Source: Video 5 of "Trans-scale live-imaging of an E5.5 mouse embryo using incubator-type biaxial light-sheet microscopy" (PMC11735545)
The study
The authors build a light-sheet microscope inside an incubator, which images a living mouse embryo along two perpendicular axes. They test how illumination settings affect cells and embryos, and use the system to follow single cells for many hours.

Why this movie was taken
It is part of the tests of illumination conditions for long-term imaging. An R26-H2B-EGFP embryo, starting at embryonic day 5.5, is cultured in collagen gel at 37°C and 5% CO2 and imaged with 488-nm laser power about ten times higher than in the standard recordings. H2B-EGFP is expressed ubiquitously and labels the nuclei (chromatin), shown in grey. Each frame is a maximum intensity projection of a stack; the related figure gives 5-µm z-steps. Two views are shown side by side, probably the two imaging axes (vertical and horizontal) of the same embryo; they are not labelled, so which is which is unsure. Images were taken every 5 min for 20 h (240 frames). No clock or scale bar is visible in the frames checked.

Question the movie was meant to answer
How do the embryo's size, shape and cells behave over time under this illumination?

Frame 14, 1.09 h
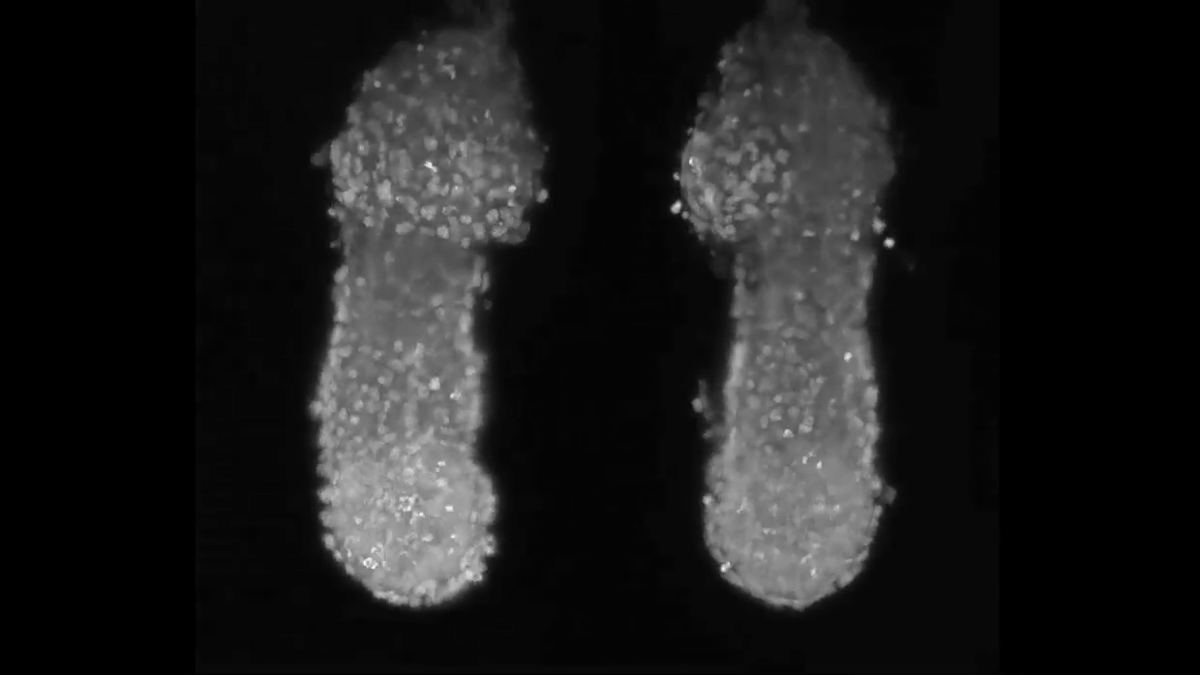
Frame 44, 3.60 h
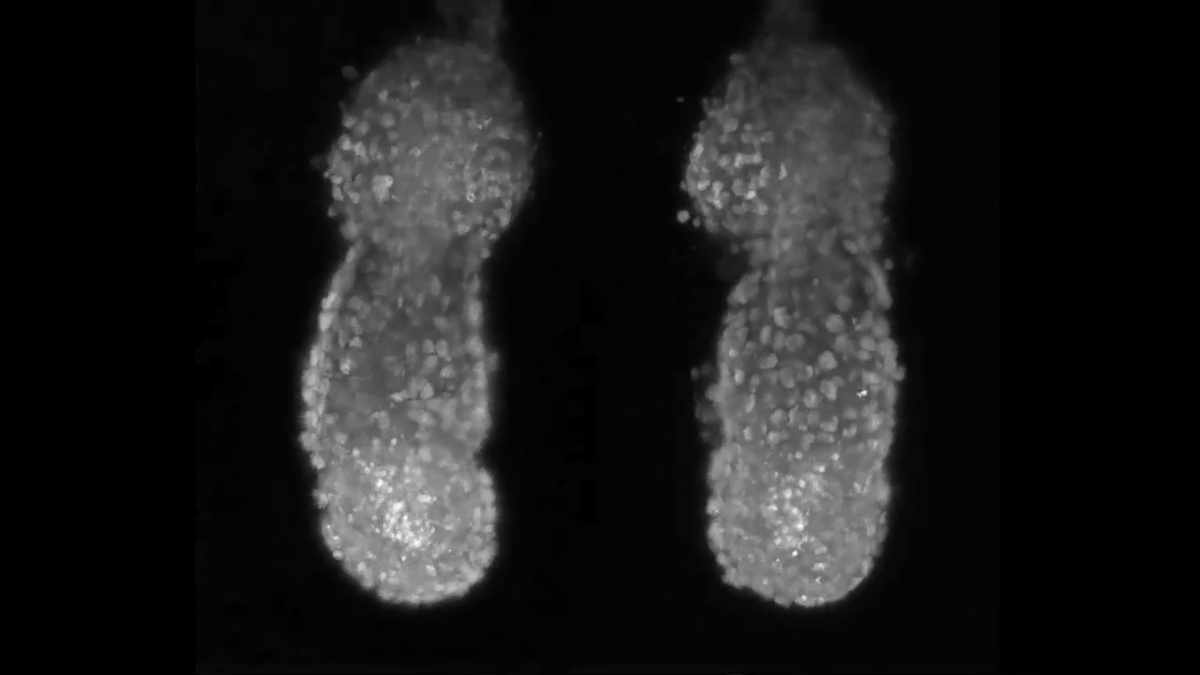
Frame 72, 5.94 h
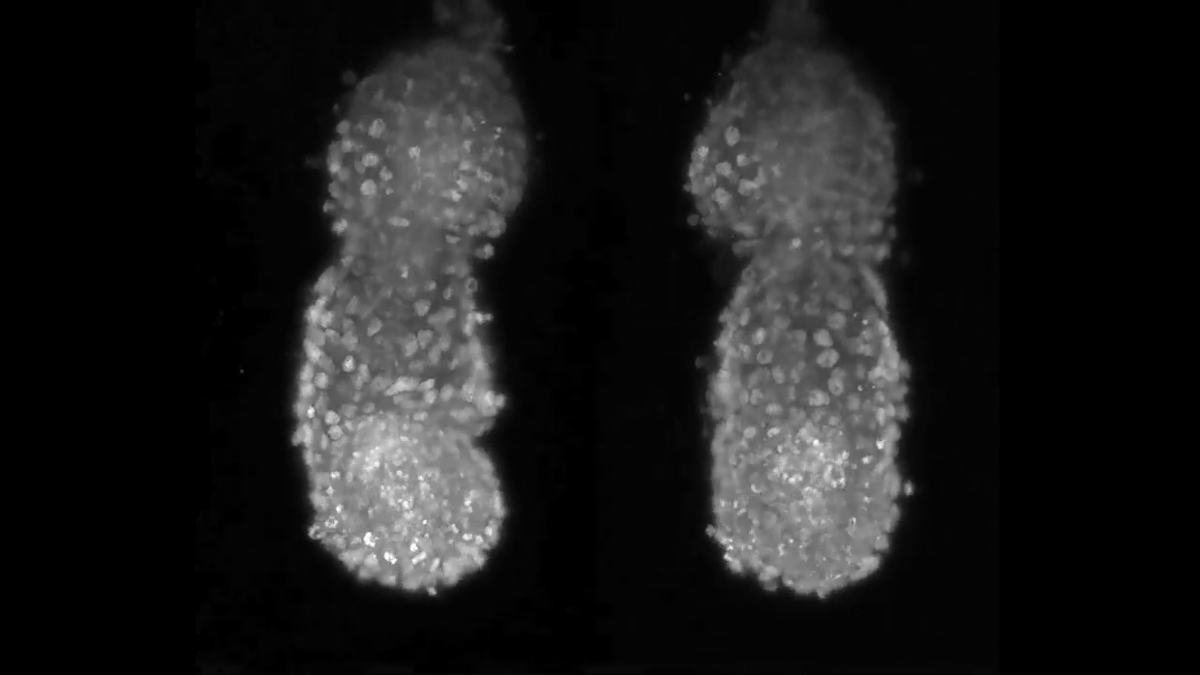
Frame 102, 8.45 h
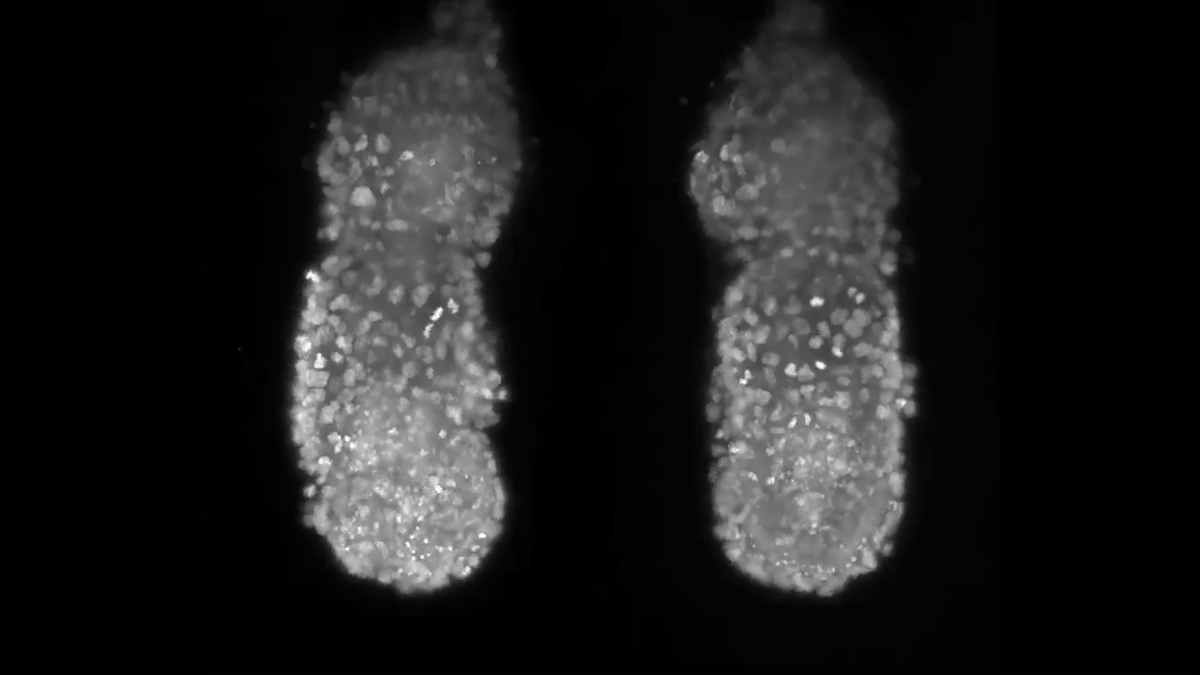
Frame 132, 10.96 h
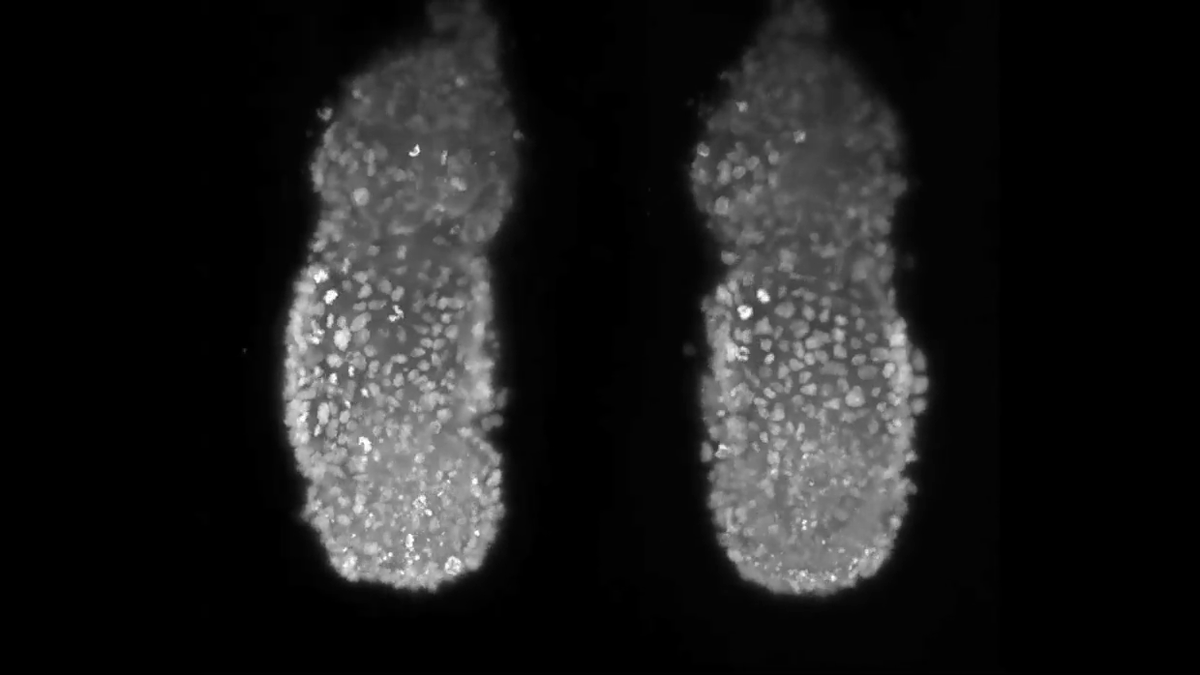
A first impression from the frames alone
Epiblast fills with its own debris, then re-forms a layer around it within hours. The projections show fragments gathering into a dense central cluster (2.3-4.5 h), loosening and spreading proximally (5-6 h), then becoming sparser. Sections of the same embryo cited in the notes show a closed lumen by 2 h and a curved epiblast row again from 6.5-7 h. Inference: survivors repolarise from the basement membrane and use the corpse-filled core as a new lumen site, a damage-triggered repeat of the rosette-to-lumen transition. Alternatively a basal row persisted throughout and only became visible as debris loosened.

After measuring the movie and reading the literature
Damaged embryo fills with debris, later looks orderly
In one mouse embryo imaged with damaging light, the inner cell layer filled its own cavity with dead-cell fragments within about 2 hours, looked disordered at 3 to 5 hours, and showed a clear curved layer around the debris again by 7 to 10 hours; whether it was rebuilt or was partly there all along is not settled.

Two tests came out partly against my first reading, and the deciding tests (3D nucleus tracking, polarity markers, a second damaged embryo) cannot be run here.

At E5.5 the epiblast is a cup of tall cells around a fluid cavity. The first reader proposed that under ten-fold light it filled with its own debris and then rebuilt a layer around it.

The filling is clear. In the section movie, probably of the same embryo, the cavity is open at the start, receives fragments by about 1 h and is closed by about 2 h. Core brightness relative to the wall rises from 0.01 and 0.10 to 1.41 and 1.23 in two of two views. The mass later shifts proximally and fades. No dark cavity returns.

Visible order falls and returns. Mean wall-to-gap contrast drops from 0.56 and 0.66 to 0.26 at 4-5 h and reaches 0.50 and 0.39 near 9 h. A fixed-depth version does not recover in the right view, and healthy embryos also lose contrast late, so contrast alone is not proof.

Was the layer rebuilt, or there all along? I split the cup into three sectors per view and compared each with scrambled images. A layer was detectable in 28 of 36 sector-frames at 2.3-3.2 h, 33 of 72 at 3.3-5.2 h and 45 of 54 at 6.8-10.3 h. Neighbouring frames are not independent and all come from one embryo. At the low point the flanks passed 31 of 48 and the distal tip 2 of 24. By eye I had seen the opposite, so I no longer say where the layer persisted.

Debris glare is a real rival. Adding blurred debris light to clear frames failed to reproduce the dip in three of three left-view frames, but matched it in one of three right-view frames. 

I favour a mixture of partial persistence and local reordering, at about 0.55. Full loss followed by a repeat of rosette-to-lumen development is possible at about 0.15: no rosette is seen, and the debris fills the original cavity. Survival, shedding and repolarisation are inferred.

Standard-power movies of one other embryo show no such episode. The paper reports the debris, but its one panel stops at 5 h; the review file adds nothing. Known work links epiblast alignment to laminin and integrin beta1 at the visceral endoderm boundary. What remains new is a single, unrepeated return of visible order.

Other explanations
1. Pure unmasking (layer intact, hidden by debris light), raised to about 0.20. For: 31 of 48 flank sector-frames keep a layer; glare lowers contrast in both views and matches 1 of 3 frames in the right. Against: it fails in 3 of 3 left-view frames; rows look broken by eye. The glare model is in-plane only, so real out-of-plane haze may be stronger.
2. Reader's account, loss of the epithelium, then repolarisation from basement membrane with the corpse core as a new lumen site, about 0.15. For: 39 of 72 sector-frames show no layer above chance at 41-63; distal sector 2 of 24. Against: core is the original cavity; no open lumen returns; no rosette seen; no polarity marker.
3. Section drift, about 0.06. For: Video 6 depth is not stated. Against: both perpendicular views change together; projections show the core at the same times.
4. Cells moving in from other tissues, about 0.04. For: no lineage label. Against: visceral endoderm stays a separate outer row; no inward stream seen.

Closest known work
Nearest on the event: PMC11735545 (opened), the source, reports the debris filling the cavity. What is left as new is only the later return of visible layered order around the debris, in 1 embryo.
Nearest on mechanism: PMC13046470 (opened in passages), epiblast cells align perpendicular to the visceral endoderm boundary through laminin and integrin beta1, fixing lumen position; normal and mutant embryos, no recovery after damage in the passages read.
PMC3991392 (opened in passages): basement membrane and integrin polarise unordered epiblast into a rosette and hollow lumen without needing cell death; normal development.
PMC4409078 (opened in passages): reviews the older cavitation model, where core cells die and cells on basement membrane form the epithelium; visually close, evidence mostly from embryoid bodies.
Abstract or opening only: PMC5570896 (mutant epiblast, p53 pathway), PMC9079111 (dead cells in organoid lumen).
Searches found no live record of a damaged E5.5 epiblast reordering around debris; they cover openly licensed titles and abstracts only.

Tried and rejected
Withdrawn: that contrast above null in every window shows persistence. That result averaged three sectors; by sector it holds in 33 of 72 at frames 41-63. Withdrawn: that the distal row persisted (2 of 24). 
Strip straightening gave noisy normals and biased contrast. Checks returned nothing; a check used a wrong mask; none is used. Fixed-depth contrast, left/right: 0.25/0.37 at frames 1-7, 0.19/0.13 near 49, 0.36/0.02 near 121; the right view does not recover on this measure. The layer may have moved deeper, but it counts against a simple recovery. Bright-pixel counts also rise in healthy Video 4 and late Video 6, so they are not specific to debris. Layer contrast also falls in healthy Video 4 late on, so loss of contrast alone is not damage. Outline matching did not separate embryos in the left view. Mitotic plates were not counted.

